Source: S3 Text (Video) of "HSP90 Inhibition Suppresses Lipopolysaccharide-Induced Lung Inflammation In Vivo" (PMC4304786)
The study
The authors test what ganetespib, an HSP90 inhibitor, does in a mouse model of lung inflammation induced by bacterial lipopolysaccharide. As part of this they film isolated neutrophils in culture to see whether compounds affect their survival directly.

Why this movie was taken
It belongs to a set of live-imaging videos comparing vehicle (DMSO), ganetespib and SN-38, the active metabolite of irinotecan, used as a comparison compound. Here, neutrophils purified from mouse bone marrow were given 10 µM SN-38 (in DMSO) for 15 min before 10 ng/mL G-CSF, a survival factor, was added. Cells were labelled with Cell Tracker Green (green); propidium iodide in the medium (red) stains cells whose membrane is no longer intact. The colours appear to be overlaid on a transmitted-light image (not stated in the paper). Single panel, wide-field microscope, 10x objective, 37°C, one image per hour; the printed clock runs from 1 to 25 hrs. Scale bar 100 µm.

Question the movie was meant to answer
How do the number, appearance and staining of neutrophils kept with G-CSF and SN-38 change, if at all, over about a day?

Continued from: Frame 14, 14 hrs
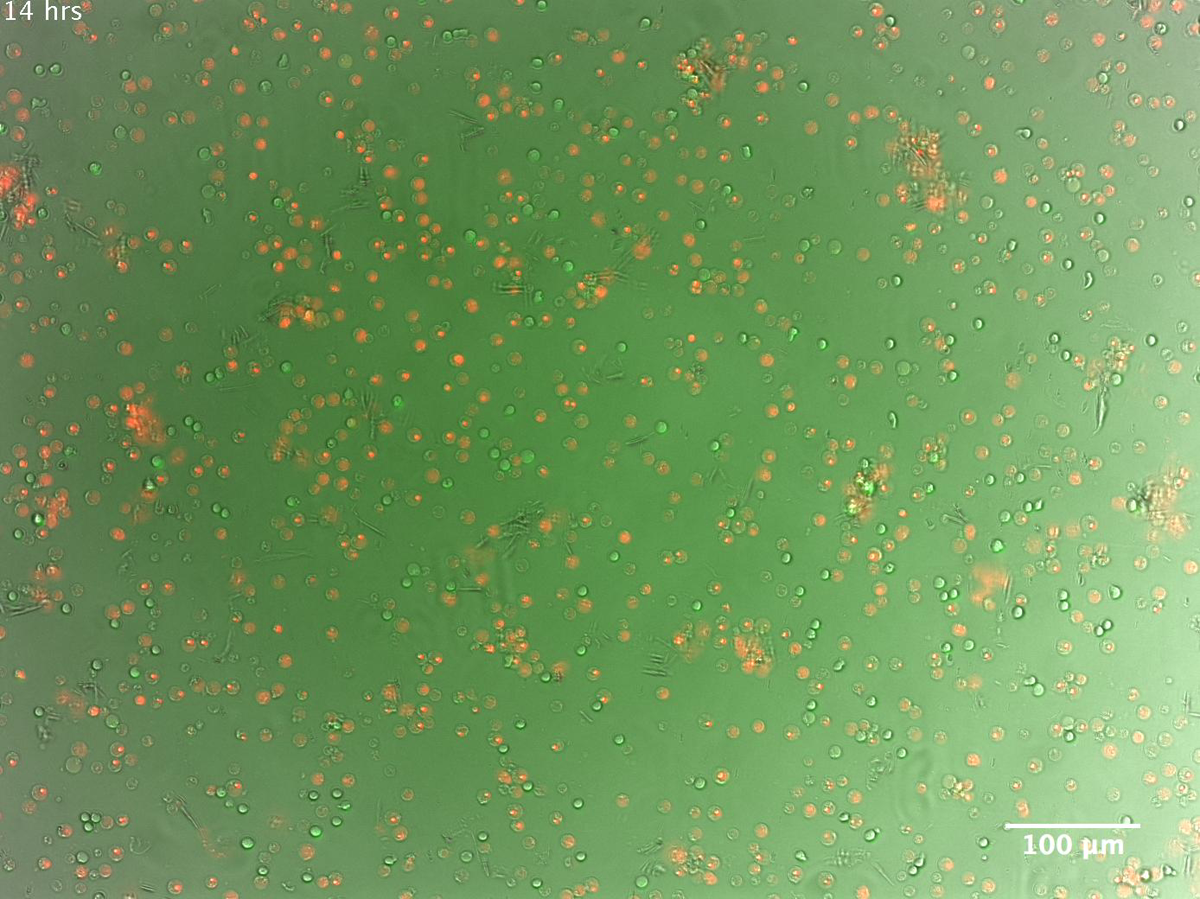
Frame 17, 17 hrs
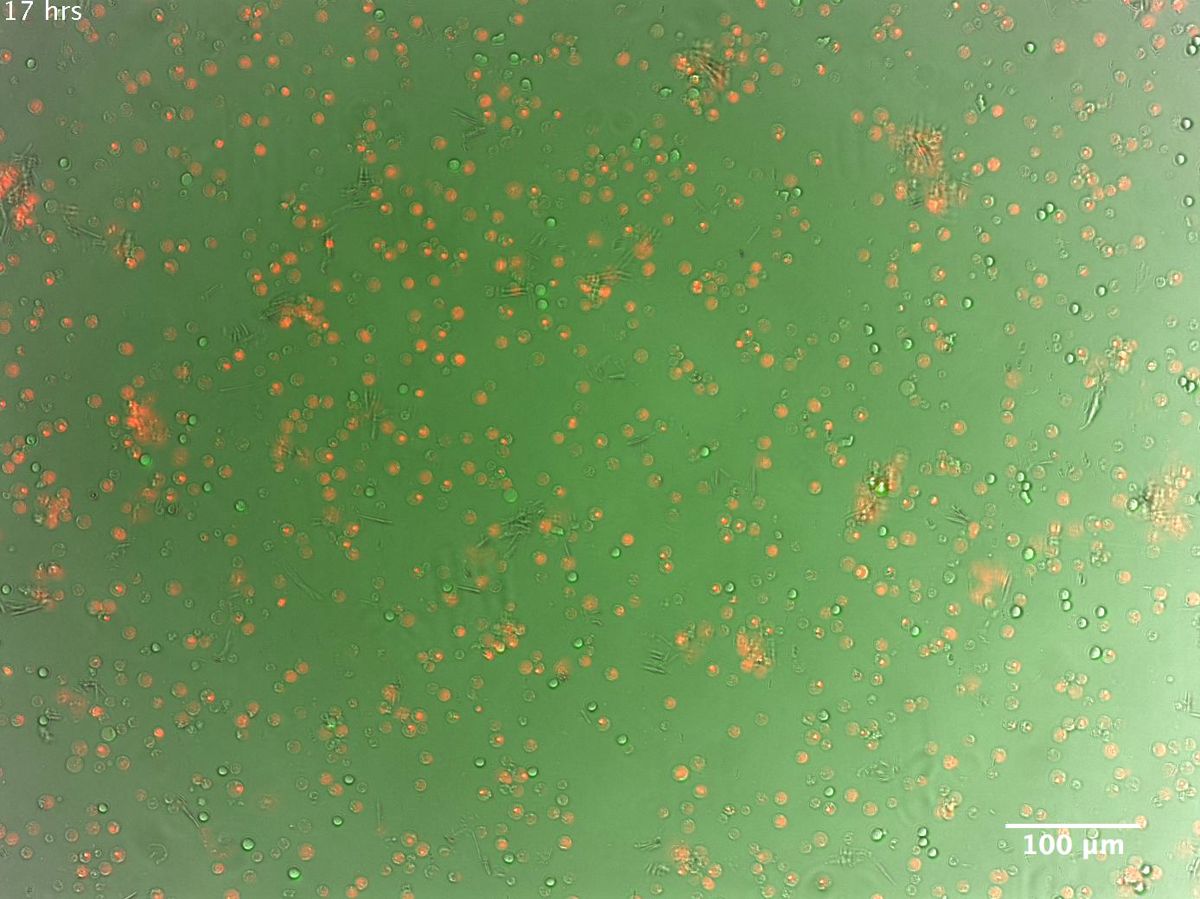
The neutrophil population is running down to its last survivors: cells that keep Cell Tracker Green and exclude propidium iodide thin out further between 14 and 17 h, without a sudden step. New deaths now add only modestly to the corpses, probably because few living cells remain to die rather than because G-CSF has begun to protect them.

The aggregates are losing their holdouts too. The needle-rich cluster that held bright intact cells at 14 h keeps fewer, and a bright cell beside another dead clump disappears between 16 and 17 h. Most survivors are now round, and the needle bundles barely move, which fits waning actin-driven crawling. Some survivors and loose corpses still change position, so limited motility or passive drift remains possible.

Corpses persist as discs with compact bright spots, still largely uncleared. Others stain only faintly, perhaps because their DNA is degraded or their membranes are only partly permeable, so propidium iodide alone may undercount the dead.

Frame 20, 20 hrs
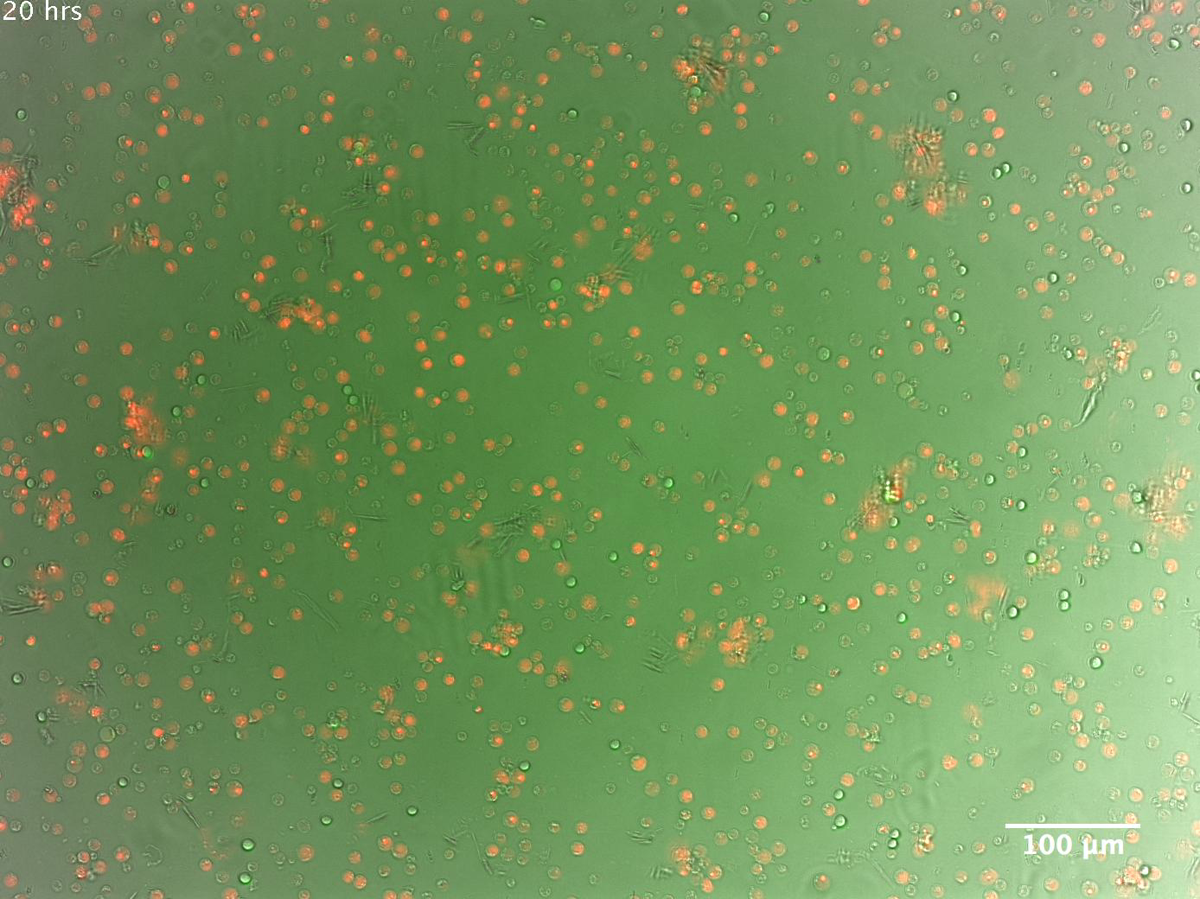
The last neutrophils are still being lost, but slowly. Cell Tracker-retaining cells thin out modestly between 17 and 20 h. One can be followed to its end: a labelled cell that excludes propidium iodide at 17 and 18 h has lost its membrane barrier by 20 h, at the same spot, with a compact stained nucleus. Propidium iodide labelling overall has levelled off, as expected when few cells remain to die.

Some survivors persist: the large needle aggregate still holds brightly labelled cells, as does the edge of another dead clump. A pale, wide labelled cell, already like this at 17 h, also keeps propidium iodide out while moving among corpses. These may have higher reserves of survival proteins, respond better to G-CSF or be another marrow cell type, although the movie cannot test that.

Movement has not stopped. One needle bundle that had been still turns and shifts by roughly 20 µm toward a nearby cell clump while neighbouring bundles hold still, and two survivors come together beside another bundle. No live cell is evident on the bundle that turns, so drift of loose material is at least as likely as pulling. Most corpses remain uncleared.

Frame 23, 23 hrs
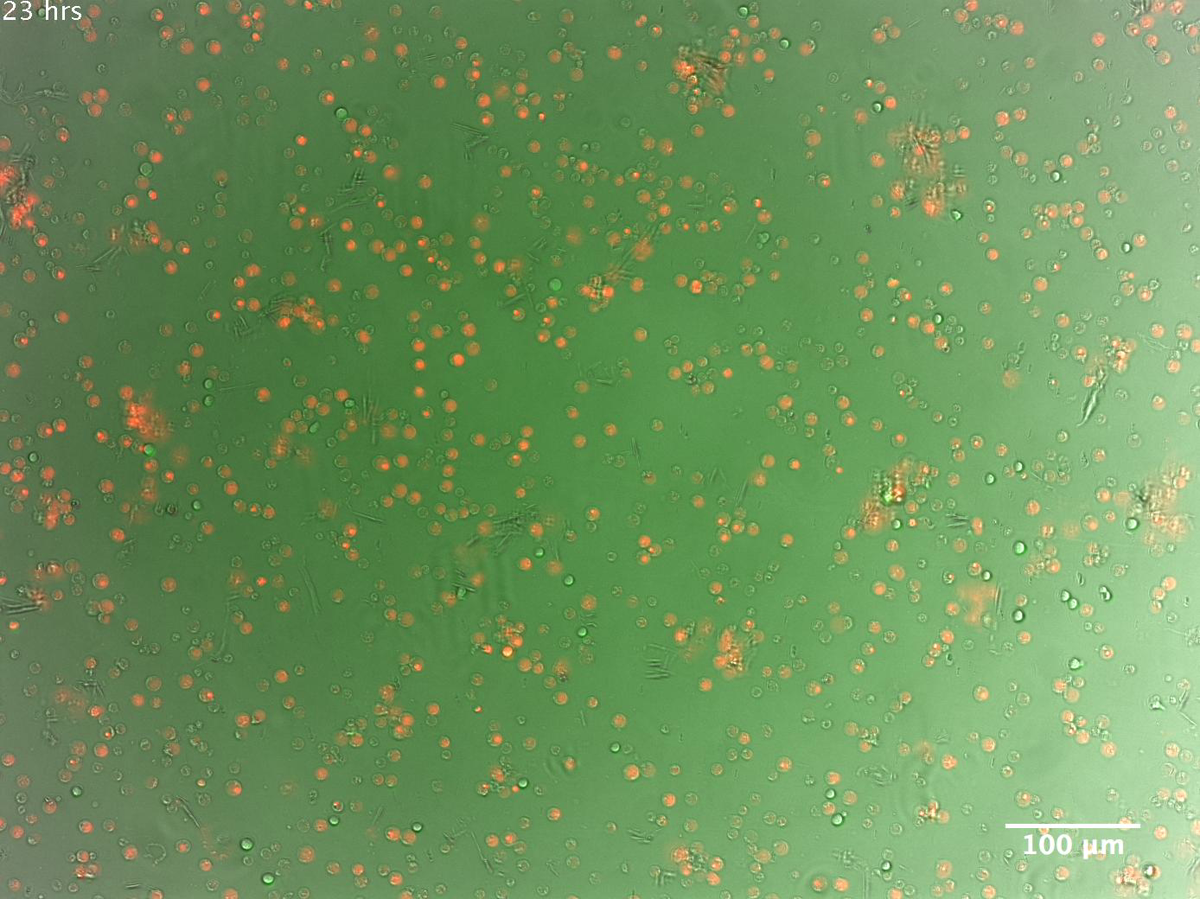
The remaining neutrophils are dying only slowly: Cell Tracker-retaining cells become slightly fewer between 20 and 23 h, and propidium iodide labelling shows no new rise. The few holdouts have probably stayed above their apoptotic threshold, through G-CSF signalling or intrinsic longevity. Bright cells persist in the large needle aggregate and beside a dead clump.

Some survivors can still change neighbours. One of a pair beside a needle bundle separates by 21 h and remains intact at 23 h, while two other labelled cells come together by 23 h. Residual crawling is plausible, but many corpses also shift, and a needle bundle appears at a previously clear spot without an obvious live cell attached. Passive movement of loose material must therefore contribute, which weakens the case for survivors pulling needles this late.

A pale, wide labelled cell still excludes propidium iodide after three hours, so such cells are not necessarily about to rupture; it could be another marrow cell type. Most corpses remain uncleared.

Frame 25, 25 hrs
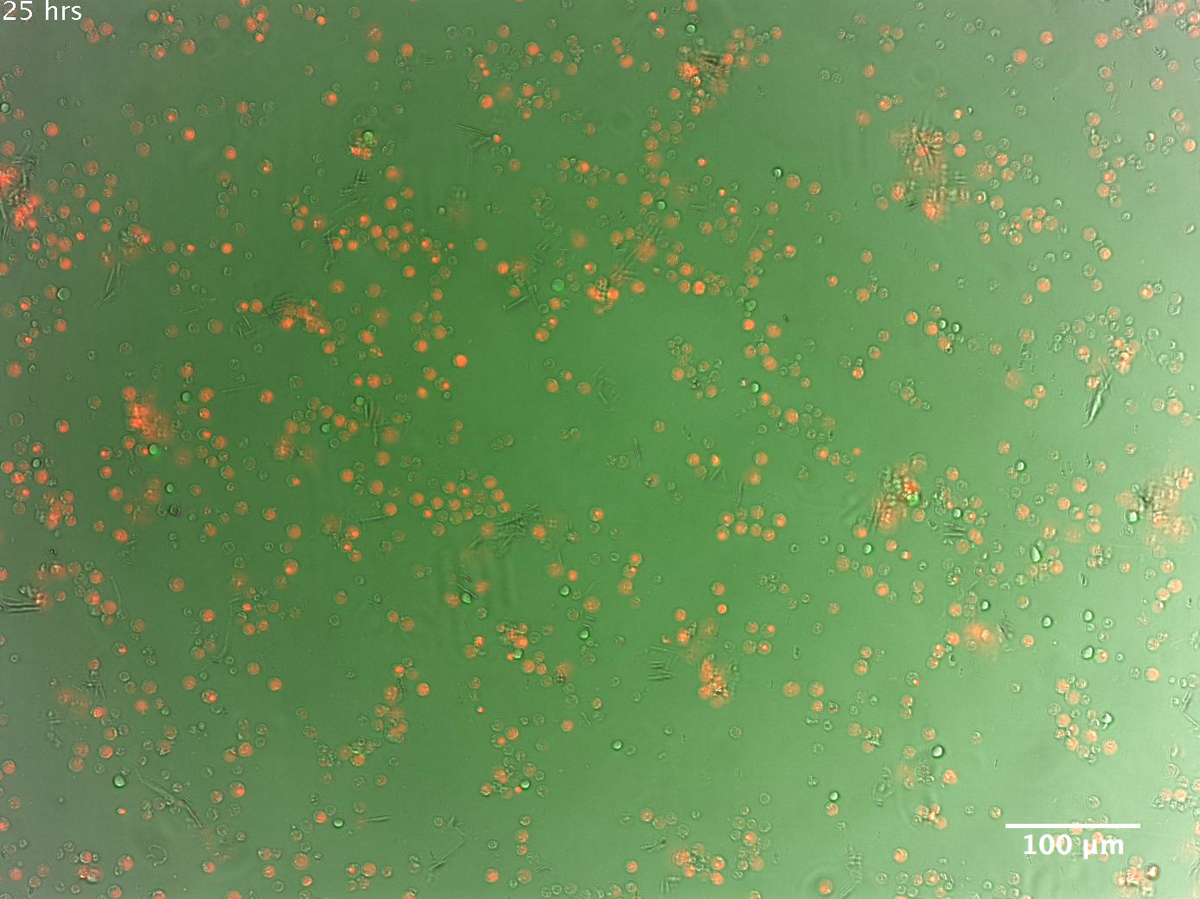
A small, long-lived remnant of neutrophils, or other marrow cells, ends the day intact amid mostly dead neighbours. About 50 Cell Tracker-retaining cells remain, hardly changed from 23 to 25 h, and propidium iodide shows no new wave. Bright cells persist in the large needle aggregate and beside the dead clump.

At least one survivor may still be active: it sits among loosely spaced corpses at 24 h and by 25 h is against a tight, raised knot of them, while nearby needles barely shift. It may be pulling corpses together, perhaps as a phagocyte, but uptake is not resolved. A pale, wide labelled cell also seems to relocate by roughly 100 µm. However, corpses elsewhere regroup into loose islands with few live cells among them, so passive movement still contributes.

Overall, most cells in G-CSF with SN-38 died asynchronously, fastest around 8–12 h, with corpses largely uncleared. In the vehicle culture with the same G-CSF, hundreds of cells are intact at 25 h, many of them polarised, and only about a fifth stain with propidium iodide, against more than nine in ten detected cells here. The SN-38 condition therefore greatly hastened death, whether through the dissolved drug, its probable precipitate or both.

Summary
Neutrophils are short-lived cells that die by built-in apoptosis unless signals such as G-CSF sustain survival proteins, including Mcl-1. With G-CSF and SN-38 present, most cells were intact at 1 h, excluding propidium iodide and holding Cell Tracker Green. By 3 to 5 h many became irregular or tapered and changed neighbours, consistent with crawling, while scattered cells lost membrane integrity. By 8 h intact cells had gathered with dead cells around needle bundles. Death was fastest around 8–12 h: cells became wide, pale, propidium iodide-positive discs, many with compact bright spots, as expected when apoptosis proceeds to secondary necrosis without clearance. The lack of a single step suggests that each cell crossed its death threshold separately. After 14 h losses slowed, probably because few living cells remained. At 25 h a small intact remnant, possibly including other marrow cells, lay among largely uncleared corpses. Vehicle-treated cells with the same G-CSF mostly survived, so the SN-38 condition overrode G-CSF protection.

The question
The movie answers the descriptive question clearly. By approximate counts, labelled intact neutrophils fell from over a thousand at 1 h to roughly 600 at 8 h, 300 at 11 h and about 50 at 25 h. They changed from smooth and round to irregular, and then mostly to wide, permeable discs. Propidium iodide-positive cells rose from about 100 at 1 h to 300 at 5 h and 700 at 11 h, overtook intact cells at about 9–10 h, and levelled off near 800 from 14 h. Weaker Cell Tracker signal around 3 h partly reflects focus, and faint corpses may make propidium iodide undercount death. In the vehicle movie the stained fraction was nearly flat after 6 h and reached only about a fifth at 25 h, so the SN-38 condition hastened death strongly. This rests on one field per condition, and the SN-38 field began with more dead cells. The route, through topoisomerase I, transcription, Mcl-1 or the needles, is not shown.

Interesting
1. Neutrophils gathered around needles and dead cells by 8 h, and some bundles moved or joined. Vehicle cells stayed mostly round for hours and formed no such aggregates. Corpses were displaced most while many motile cells were alive and held still more often after they died. This could be swarming toward crystals or dying cells. Confidence is fairly high for gathering, moderate for cells moving material early and low late, when loose material drifted too. Faster imaging with an LTB4-receptor blocker, an actin inhibitor and inert needles would test it.

2. The needles are probably precipitated SN-38, which is poorly water-soluble [PMC4631600]; vehicle shows only a few small ones. They would lower the dissolved dose and add a particle stimulus that might itself kill or activate cells. Confidence is moderate to high that most came with the drug, moderate for their identity. Raman spectroscopy, measurement of dissolved SN-38, filtered drug and inert needles would separate these effects.

3. A few cells stayed intact to 25 h, including bright cells in the large needle aggregate and pale, wide cells. They could be younger neutrophils, strong G-CSF responders or other marrow cells. Persistence is fairly certain; identity is not. Ly6G and maturation markers, Mcl-1 staining and single-cell tracking with and without G-CSF would separate these.

